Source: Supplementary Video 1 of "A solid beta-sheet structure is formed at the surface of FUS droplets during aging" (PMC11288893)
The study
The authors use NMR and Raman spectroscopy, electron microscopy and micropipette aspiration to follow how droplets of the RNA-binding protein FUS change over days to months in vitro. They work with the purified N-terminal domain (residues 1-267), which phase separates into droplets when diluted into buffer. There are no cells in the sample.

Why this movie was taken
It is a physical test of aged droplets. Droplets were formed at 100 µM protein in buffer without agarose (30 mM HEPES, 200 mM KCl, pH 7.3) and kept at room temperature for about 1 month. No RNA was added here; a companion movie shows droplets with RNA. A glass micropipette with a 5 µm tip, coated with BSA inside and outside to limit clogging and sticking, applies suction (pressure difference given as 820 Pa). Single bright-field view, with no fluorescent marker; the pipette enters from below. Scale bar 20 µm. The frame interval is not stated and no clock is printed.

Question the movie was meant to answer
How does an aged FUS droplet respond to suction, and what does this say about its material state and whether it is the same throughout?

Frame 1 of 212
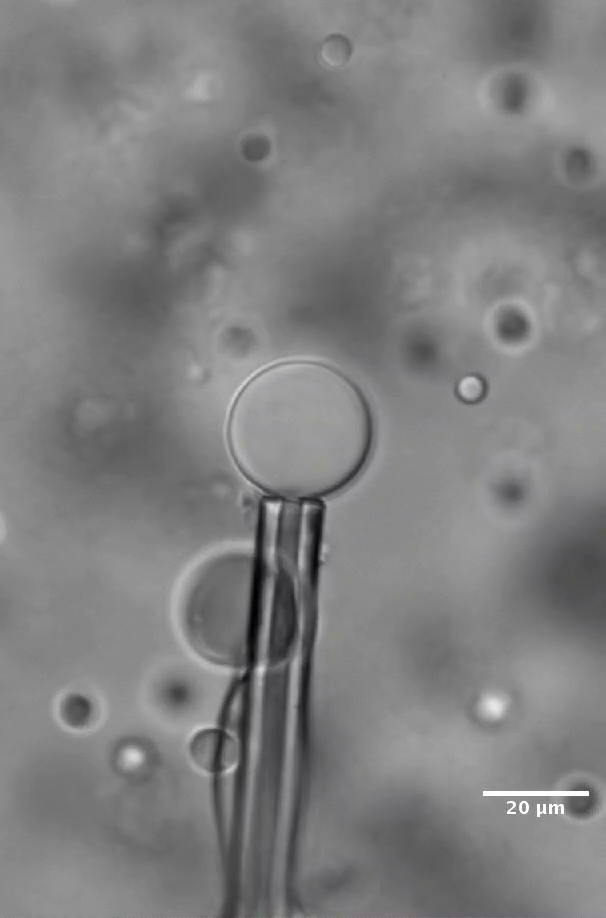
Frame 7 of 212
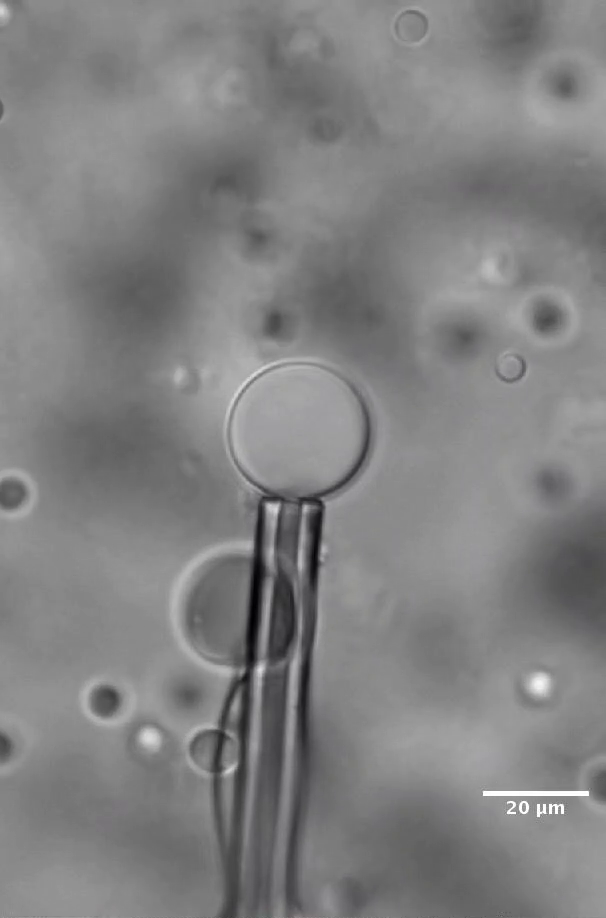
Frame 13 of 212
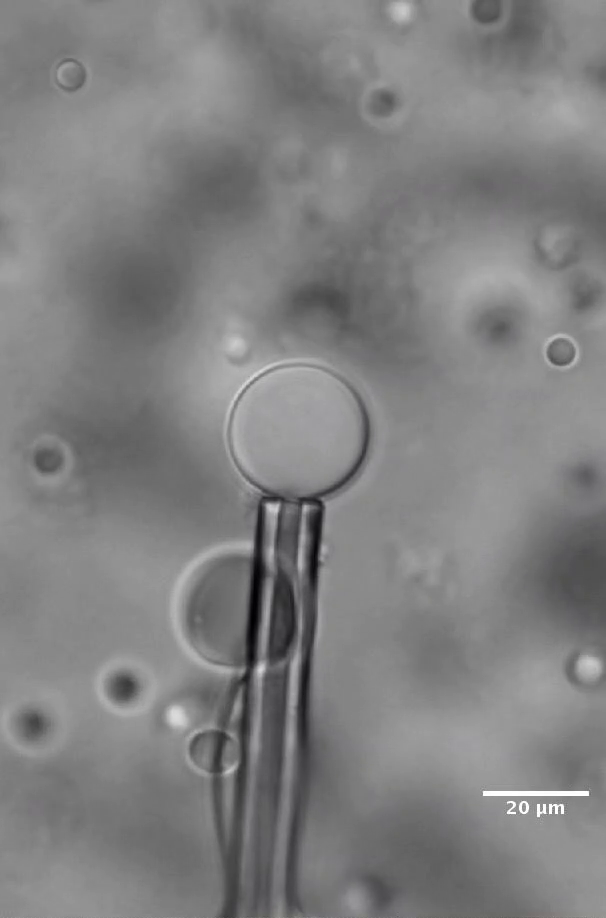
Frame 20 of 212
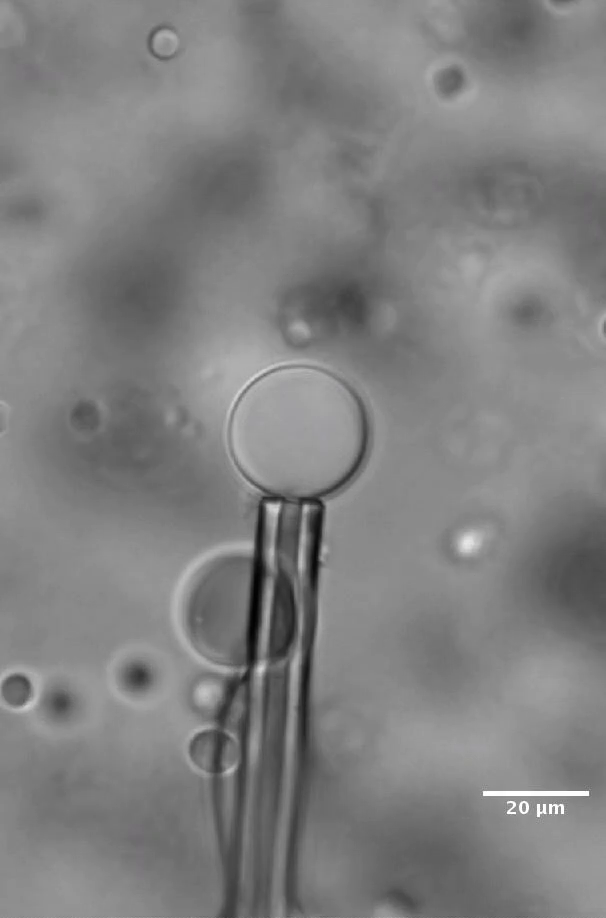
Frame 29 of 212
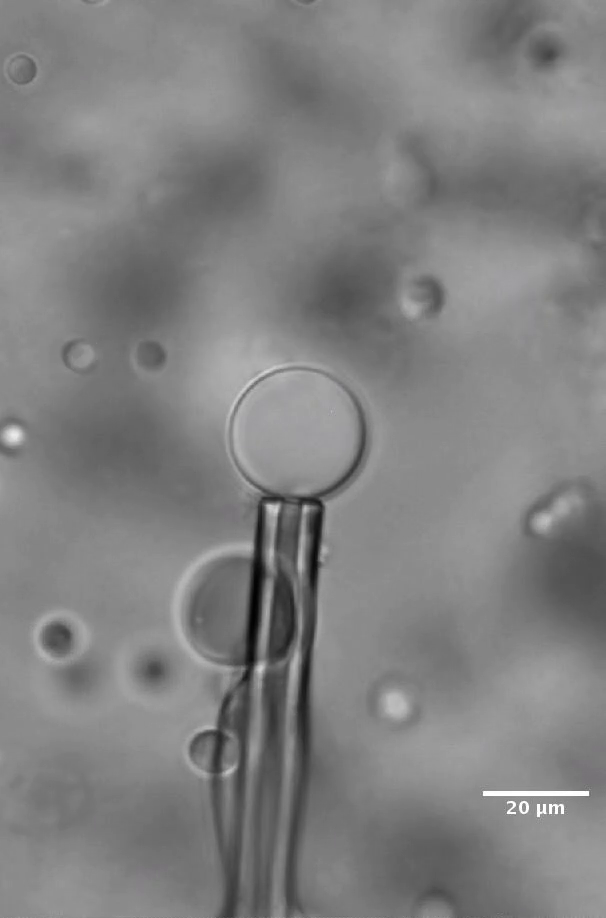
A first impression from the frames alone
Shrinkage may depend on distance from the pipette mouth, not only on how hardened each droplet is. Frames: the three droplets within roughly 20 µm of the mouth shrink (held, 3 µm and large shaft-bound). The 9 µm droplet far down the shaft keeps its size, and the small bright droplet that settles about 35 µm down near frame 59 shows no obvious loss by frame 212, although it is out of focus. The notes explained the difference by hardness. Inference: protein-poor pipette filling buffer, leaked or expelled near the tip, or flow drawn past the tip could make a local zone below the saturation concentration. The sensitivity of the dense phase to its dilute phase would then be part of the assay. There are only five droplets, so position and hardness cannot be separated here.

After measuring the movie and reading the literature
Untouched aged FUS droplets also shrink during suction
In this one suction movie, three of four droplets stuck on or beside the pipette, none of them held at the mouth, shrank anyway, including one far from the mouth that was thought stable, and the cause has not been tested.

What cannot be decided comes first. This movie has no run without suction, no matched pipette filling, no dye and no hardness measure, so the cause of shrinkage is untested. The companion movie cannot supply a control: it contains RNA, lasts about 3 s and has no shaft-bound droplets; its two measurable free droplets do not shrink.

What is seen: of four droplets on or beside the pipette shaft that are not held at the mouth, three shrink. The large one goes from 24.3 to 20.4 µm, about 41% of its volume, and a separate top-to-bottom measure agrees. Its halo contrast is steady, so focus is an unlikely cause. The small droplet at the mouth falls from about 4 µm to almost nothing. The bright droplet 37 µm down, listed by the reader as stable, halves in width and loses most of its brightness, though it is out of focus. Only the 9 µm droplet, 50 µm away, is stable.

The reader's mouth-centred zone is not supported. A distance rule now rests on one stable droplet. Passing droplets drift in a uniform crosswind with no flow toward or away from the mouth, although the last few micrometres are not sampled. Free droplets show no distance trend. In the reader's favour, diameter loss does rank with distance in all four bound droplets; R-squared loss does not.

I lean, at about 40%, to a bath below saturation across the field. Thirteen of fifteen free tracks narrow, but only six keep steady contrast, of which five narrow, and late arrivals are not clearly smaller. Both small shrinkers may instead be spreading on glass, and the stable droplet may be harder.

The paper reports crust collapse and does not mention the bystanders, although Fig. 3e shows the large one. Its model draws the mature surface as an inert shell that hinders exchange. A large aged droplet losing volume while smooth and nearly round sits awkwardly with that, if the loss is dissolution. Early on it loses volume at about half the held droplet's rate (my arithmetic). The held droplet's wrinkling still points to a solid skin, so the main conclusion stands.

Solution-driven shrinkage of condensates is known (PMC11082165, PMC11733949), as is uneven stiffening of FUS droplets (PMC12479745). New here is only the count in one movie. Decisive test: follow all droplets without suction, then with supernatant in the pipette.

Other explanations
1. Local dilute zone at the mouth (the reader's), about 20%. For: diameter loss ranks with distance in 4 of 4 bound droplets, about 0.04, 0.019, 0.009 and 0 µm/frame at 10, 23, 37 and 50 µm. Against: n=4 with size, arrival and focus confounded; R-squared loss, expected for diffusion-limited dissolution, does not rank (0.049, 0.22, 0.0096, 0 µm²/frame); no radial flow, although few tracks lie within 25 µm of the mouth and none is in the immediate few micrometres, so a small leak is not excluded; no distance trend in free droplets.

2. Different hardening, about 20% alone, also compatible with the leading explanation. For: the stable droplet lies between shrinking ones in size. At the mouth droplet's R-squared rate it would end at 6.2 µm (excluded); at the bright droplet's rate 8.4 µm against 8.9 measured (only moderately excluded). Against: hardness unmeasured.

3. Spreading on glass after contact, about 15%. For: both small shrinkers shrink after settling on or beside the shaft; the mouth droplet barely changed at f115-133 and then fell. Against: no thickening shaft outline; thin films would be invisible.

4. Focus drift, about 5% for the large and mouth droplets, more for the bright one and the free ones. Against: stable halo contrast, two agreeing size measures of the large droplet.

A bead pair on the right wall about 11 µm from the mouth did not visibly change. If it is FUS, it counts against a mouth zone and against field-wide dissolution; its identity is unknown.

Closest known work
Nearest opened: PMC11288893 (source), same movie; crust collapse reported, bystanders not. What is left as new is only the measurement that 3 of 4 unheld droplets shrink and one does not.
PMC11082165 (passages opened): BSA condensates move toward conditions that dissolve them. Same: position-dependent dissolution. Differs: imposed gradients, no suction.
PMC12146704 (passages opened): nucleolus aspiration with buffer-filled pipettes. Differs: no bystander shrinkage in the passages returned.
PMC11733949 (passages opened): condensates swell or shrink with solution conditions. Differs: bulk volumes, salt.
PMC12479745 (passages opened): ageing FUS condensates, stiff shells, some uniformly stiff and others mixed at 24 h. Differs: no dissolution test.
Ten title/abstract searches of open papers found no report of pipette-related bystander shrinkage; this is a limited search.

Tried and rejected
Focus drift for the large droplet: rejected. Shaft film: none seen. Leak flow: no radial pattern, 21 tracks, poor sampling at the mouth. First loose detection mostly caught edges. Outer-area sizing of the mouth droplet spoiled by the glass edge. Held silhouette at f180 is a segmentation failure. Large-droplet circle fits at f50 and f100 are outliers, hence robust slopes. Video 2: 3 of 5 fits failed even after a second method.

